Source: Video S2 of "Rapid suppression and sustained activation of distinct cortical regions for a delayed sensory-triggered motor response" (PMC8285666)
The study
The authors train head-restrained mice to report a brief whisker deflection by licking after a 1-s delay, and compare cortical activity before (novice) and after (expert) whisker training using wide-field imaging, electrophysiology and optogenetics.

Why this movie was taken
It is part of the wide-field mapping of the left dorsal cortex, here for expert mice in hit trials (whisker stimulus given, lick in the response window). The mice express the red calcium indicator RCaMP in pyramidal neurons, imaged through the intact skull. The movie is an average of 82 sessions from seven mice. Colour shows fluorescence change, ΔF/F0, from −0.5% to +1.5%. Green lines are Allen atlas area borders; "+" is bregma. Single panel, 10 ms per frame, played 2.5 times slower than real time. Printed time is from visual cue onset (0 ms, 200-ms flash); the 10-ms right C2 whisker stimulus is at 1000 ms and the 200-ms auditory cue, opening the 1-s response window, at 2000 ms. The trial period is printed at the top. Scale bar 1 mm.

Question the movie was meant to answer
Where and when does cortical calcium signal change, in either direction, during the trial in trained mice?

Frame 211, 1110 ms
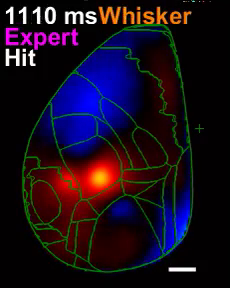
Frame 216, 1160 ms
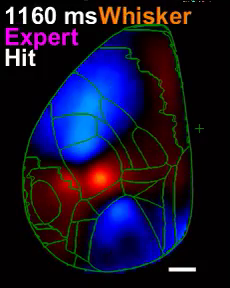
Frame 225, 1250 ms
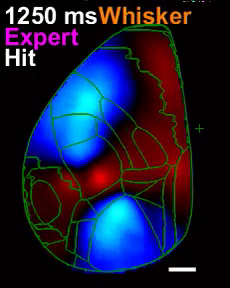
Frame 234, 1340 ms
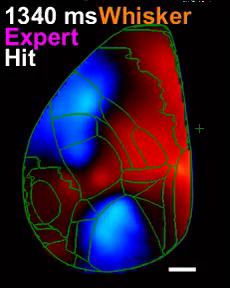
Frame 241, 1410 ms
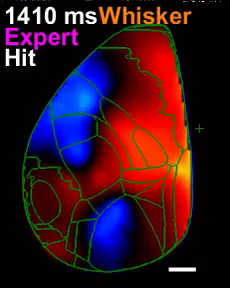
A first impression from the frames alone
Orofacial decrease starts within tens of ms of the whisker response but ends well before the go cue. Frames: at 1060 ms this territory is near or slightly above reference. By 1110 ms it is broadly negative, and it is deepest around 1210-1290 ms. It shrinks from its medial side and is gone by about 1650 ms, some 350 ms before licking is allowed. A signal that simply blocks licking would be expected to last through the delay. Inference: this may be a brief cancel or reset of an immediate lick, or a short orofacial pause, after which another mechanism holds the lick. The onset is too fast for a typical blood-volume change (established knowledge), although the later part could include one.

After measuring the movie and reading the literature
Mouth cortex dips briefly after the whisker cue
In trained mice, the mouth-and-tongue part of the cortex dims about a tenth of a second after a whisker touch and recovers well before licking is allowed, a real effect that the authors already report as an early brake on licking.

The observation holds. After the whisker deflection in trained mice, whisker sensory cortex lights up at 20-30 ms. Some 50-100 ms later the signal falls across mouth and nose sensory cortex, lateral motor cortex and front-lateral barrel cortex. In three of three regions it is deepest at 1210-1250 ms (roughly -0.3 to -0.5%) and back to zero at 1530-1590 ms, over 400 ms before the go cue. The negative area shrinks from its medial side.

The strong form is in one of four wide-field movies, expert hits. The other three have weaker dips at the same place: expert misses about 40% as deep, the novice movies shallower still. Each movie is a single average, so individual mice cannot be counted.

The decrease is very probably neural. Activity-independent tdTomato mice lack it (Fig S3), although that label sits in a different cell type. Tongue-jaw motor neurons, recorded in other mice, fire less at about 40-100 ms (Figs 4A, 5D).

The first reader's idea, a brief cancel of an immediate lick followed by another way of holding it, is partly supported. Suppression is weaker before early licks, exciting tongue-jaw cortex adds early licks and silencing it removes some. No experiment removed the suppression itself, so its necessity is untested. Some results go the other way. Expert misses also show the dip in spikes and calcium (Figs 5E, S6E). Silencing around the whisker had no significant effect on early licks in no-go trials (p=0.239), and it lowered hits and raised false alarms. The sustained lick plan is placed in anterior lateral motor cortex; what holds the lick back later is not shown by this movie.

Why the calcium dip ends near 1.55-1.6 s is undecided. Tongue-jaw spikes recover by about 120 ms after the whisker, and return to baseline in quiet trials. Medial motor cortex is rising fast during the return, which could cover the dip; yet undipped lateral neighbours rise more slowly than the dipped regions, so part of the return must be recovery. In quiet hit trials the decrease is still broad at 270-320 ms (Fig 6A), the last time shown. Slow indicator decay is my inference. A movement pause is less likely, because trained mice already move little before the whisker.

The main finding is not new. It is in the title, abstract and several figures of the source paper, and a later paper finds it in both main cell classes. Only the lateral retreat and exact end time are left. The useful follow-up is lateral mouth cortex over the whole delay in quiet trials of the public dataset.

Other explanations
Percentages are not exclusive.
1. Blood-volume artefact as main cause: about 5%. For: tdTomato shows diffuse negative signal, mainly posterior. Against: no orofacial dip in tdTomato; matching spike dip.
2. A pause in orofacial movement: about 15%. For: close link between movement and this cortex; the movie cannot test it. Against: trained mice already move less before the whisker and jaw and tongue speed climb afterwards (Fig 1F, electrophysiology mice); the dip persists in trials selected for no delay jaw movement (Fig 6A).
3. Whisker-evoked surround inhibition scaled by training or by response size: about 25%. For: weak dips in 3 of 3 other movies; expert misses have a smaller wS1 response (about 0.7 against 1.0, Fig S6E) and a smaller dip in the movie. Against: novice hits have nearly the expert wS1 response but almost no tjM1 dip (Fig S6A).
4. Suppression that fades or is released by itself by about 600 ms: about 45%. For: spikes recover early; dipped regions rise faster than undipped lateral neighbours. Against: simultaneous, faster rise medially. A dedicated reset signal is untested.
5. Display or baseline artefact: under 2%. Same scale in 4 of 4 movies, and the paper's rebaselined maps show it.

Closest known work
PMC8285666 (source, opened): same effect, controls and interpretation. Left over: only the lateral retreat and exact end time of the calcium dip.
PMC9187120 (opened, passages): whisker deflection rapidly lowers both regular- and fast-spiking tjM1 firing in experts (40-90 ms window), across layers, and may help suppress early licking. Spikes only, and a reanalysis of largely the same recordings.
PMC6859494 (opened, passages): no-delay task in which tjM1 inactivation inhibits licking. The source paper cites it as showing early tjM1 activation instead of suppression.
PMC13346651 and PMC8186564: seen in search only, not opened.

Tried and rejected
Repeated-frame check: none at 190-300 in 4 of 4 movies. One global negative wave: rejected, as the visual decrease persists through the delay in the novice and miss movies while the orofacial one does not. Two-component decomposition (98% of variance): compatible with dip plus rise but cannot separate release from masking, so not used as evidence. Slope comparison: mixed; medial regions support masking and lateral regions speak against it. My first statement that undipped regions rise 'at similar or faster rates' held only medially and is withdrawn. So is the claim that the whisker response is similar in all movies: Fig S6E shows it smaller in expert misses. Also withdrawn: that the novice spike movie shows no comparable dip. The hand-placed 'ALM' region was not used.

